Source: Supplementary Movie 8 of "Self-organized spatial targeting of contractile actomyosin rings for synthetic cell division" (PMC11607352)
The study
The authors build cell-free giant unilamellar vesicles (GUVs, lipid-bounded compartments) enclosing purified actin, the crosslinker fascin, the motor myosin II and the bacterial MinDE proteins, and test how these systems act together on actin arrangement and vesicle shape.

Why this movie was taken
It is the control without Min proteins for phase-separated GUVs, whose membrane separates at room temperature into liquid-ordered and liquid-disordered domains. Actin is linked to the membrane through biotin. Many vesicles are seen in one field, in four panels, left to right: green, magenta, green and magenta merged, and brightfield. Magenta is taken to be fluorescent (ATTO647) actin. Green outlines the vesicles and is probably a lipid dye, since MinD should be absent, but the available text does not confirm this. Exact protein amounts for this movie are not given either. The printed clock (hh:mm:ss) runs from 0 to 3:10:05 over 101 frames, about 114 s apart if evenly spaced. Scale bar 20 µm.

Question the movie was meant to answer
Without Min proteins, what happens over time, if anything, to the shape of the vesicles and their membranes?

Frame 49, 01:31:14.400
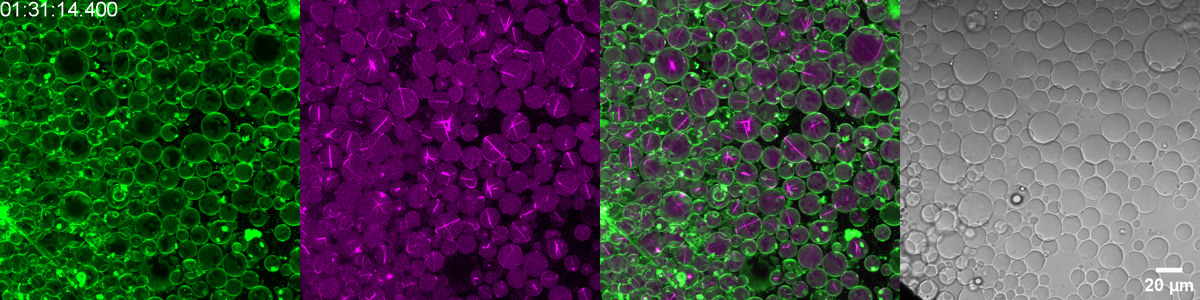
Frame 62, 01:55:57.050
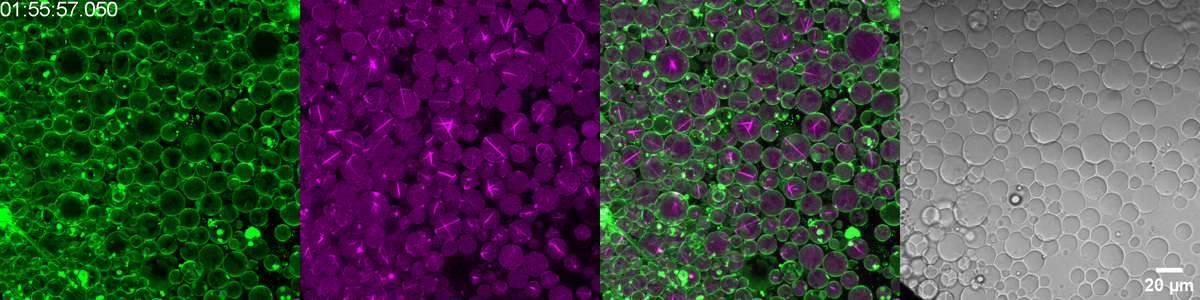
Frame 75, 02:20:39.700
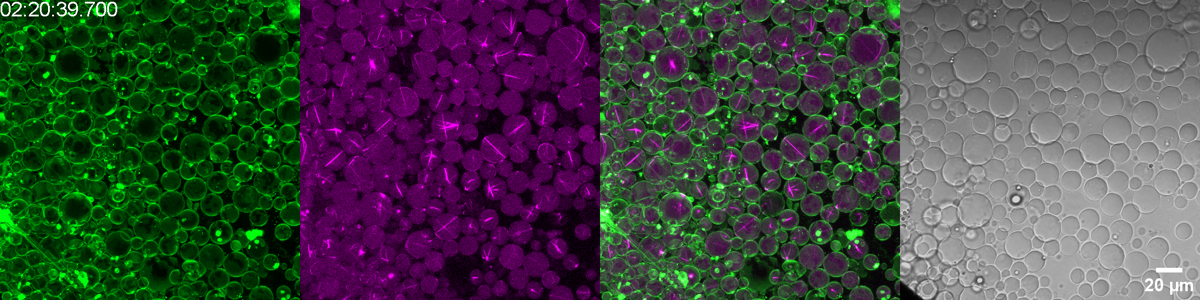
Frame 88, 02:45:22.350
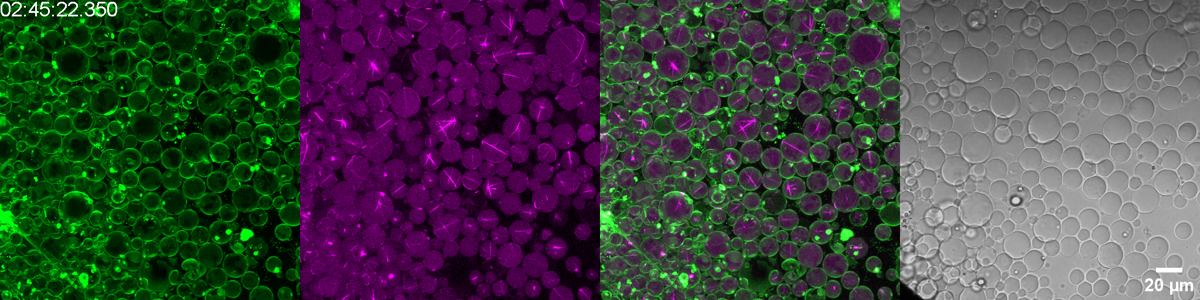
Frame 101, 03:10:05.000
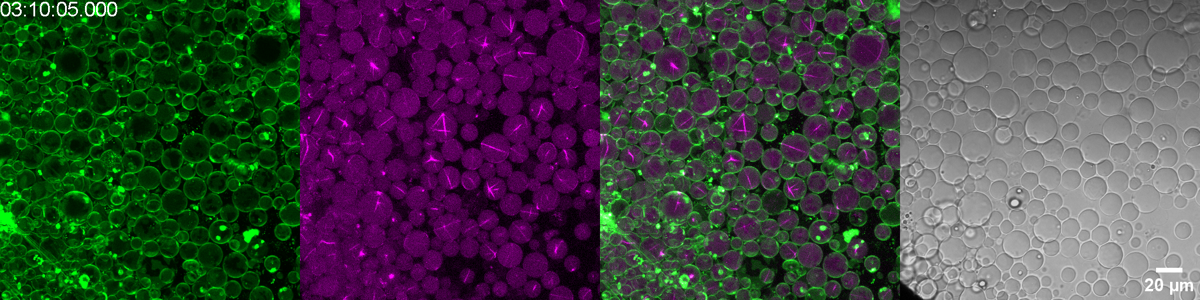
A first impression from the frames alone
A bright body appears on the rim of a large vesicle, the outline becomes pointed there, and the body then seems to flatten into the rim. Seen: no such body is evident at frame 46. From frame 52 a small, round, bright body a few micrometres wide sits on the rim and stays there through about frame 75. Around frames 78-83 the vesicle outline looks tapered toward it. Later the body reads as a bright patch along a rounded rim. Inference: this could be a disordered-phase bud that was later reabsorbed, or an outside lipid droplet or small vesicle that docked and then wetted or fused with the membrane. Either would be a local shape change without Min proteins, which qualifies the notes' statement that no bud develops.

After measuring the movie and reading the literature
Bright speck crosses vesicle edge in flattened image
On one of one large synthetic vesicle tracked, a small bright lipid body that seems to pop out and melt back in is most likely a speck or tiny vesicle on the surface that crosses the visible edge in an image flattened from a stack, with no measurable change in the vesicle's outline.

Two tests are missing or went against me. Whether the body is continuous with the vesicle membrane needs bleaching or single z-slices, which this file lacks. And a large rigid roll, my first idea for how the body moves, was not supported: when it re-enters the outline, membrane texture elsewhere stays mostly in place. Everything below concerns one event on one vesicle.

In this control, lipid vesicles hold actin, fascin and myosin without Min proteins, and the authors say they stay round for three hours without budding. The first reader saw a bright body on a large vesicle appear, pull the outline to a point and melt into the rim.

The body is real: from frame 55 a lipid-labelled object 3-4 µm wide sits on the rim of a vesicle about 26 µm across, often looking hollow. The story does not hold. A spot is already inside the projected outline at frames 50-54, near 0.8 of the radius; it overhangs the edge at 1.04-1.10 (frames 56-64) and ends inside at about 0.85. Its flux is about 2560 at frame 55 and 2310 at frame 101, with a moderate rise between (some pixels saturate), and the last frames show a compact patch with ordinary rim outside it. In brightfield the outline departs from round by at most 0.12 px at frames 74-79 and 0.21 px at 80-86, where an artificial 1 px bump reads 0.5 px. That null applies to the brightfield plane, and a closed-neck bud would also leave its mother round.

Supplementary Fig. 6 shows the same field and labels it as Z-projections of ATTO488-DOPE. In a projection, something on the upper or lower part of a sphere appears inside the outline and sticks out only near the equator. So 'tapering' and 'flattening' are most simply a body crossing the projected edge, by sliding, partial roll or pushing by neighbours. Which one is untested. Its separation from a rim actin cluster stays within 26-38 degrees under a same-side assumption, which is suggestive but not strict.

The start also remains open. Flux rises about 3.5-fold over frames 50-55, fitting entry into the imaged slab, docking, or less likely a small bud. Between 29 and 37 sizeable bright blobs were present at the three later frames counted, and lipid aggregations are known in emulsion-made vesicles (PMC6856842).

The source paper does not mention this body, and its claim of round vesicles is not contradicted here. I score it as a projection artefact of an ordinary lipid body.

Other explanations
1. External small vesicle or clump docks around frames 49-55 without fusing: about 0.35; this is one way the best explanation could begin, not exclusive of it. For: flux rise; many bright bodies and debris. Against: first seen inside the outline, not approaching sideways.
2. Independent body above or below, never attached: about 0.12. For: at frames 52-55 the vesicle moved about 3 px left and the body about 2 px; texture stayed while the body moved. Against: at frames 72-75 body (84.1 -> 89.4) and vesicle (72 -> 75) move right together; it stays with the vesicle for about 90 min.
3. New disordered-phase bud that is reabsorbed: about 0.05. Against: flux retained, compact final patch, no brightfield bulge. A stable closed-neck bud is not excluded.
4. Oil or lipid droplet that wets or fuses: about 0.05. Against: looks hollow, no evident brightfield contrast, dye does not spread.
5. Stage, focus or camera fault: about 0.02. Drift 0.4 px or less; reference blob steady.

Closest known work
PMC11607352 (source; opened): nearest. Same field and preparation; reports Min-driven blebs and a non-reabsorbed out-bud and says Min-free vesicles stay spherical. My brightfield result for one vesicle agrees. Nothing biological is left as new; only the reading of this body as a projection effect is added.
PMC10784401 (opened, passages): domain-induced budding and closed-neck buds in Lo/Ld vesicles; would apply if the body were a true bud, which is not shown.
PMC6856842 (opened, passages): mentions lipid aggregations in inverted-emulsion GUV preparations; no rim tracking.
PMC12326166, PMC10144487 (opened, passages): droplet-transfer GUV preparation; nothing specific to this event.
PMC8050101 (opened; no match for 'bud'): actomyosin in vesicles; the source credits it for actin-filled buds, while no actin signal is evident in this body.
PMC6096984 (abstract only): light-driven budding and bud retraction; different trigger.

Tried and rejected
My first version proposed a 35-40 degree roll; the texture test did not support a large roll at re-entry, so that is withdrawn. The texture patches may include neighbours above or below. The first body search locked on to the sector edge before frame 52 and was replaced by local tracking. The Movie 7 outline control failed in a check (wrong search range); redone in a check, it gave residuals of 0.34-1.98 px, higher in many early and blebbing frames but overlapping, so it is only a weak control; the synthetic bump is the better one. Fine brightfield radii at angles touching neighbours were unreliable. The aster hub as roll marker was inconclusive.

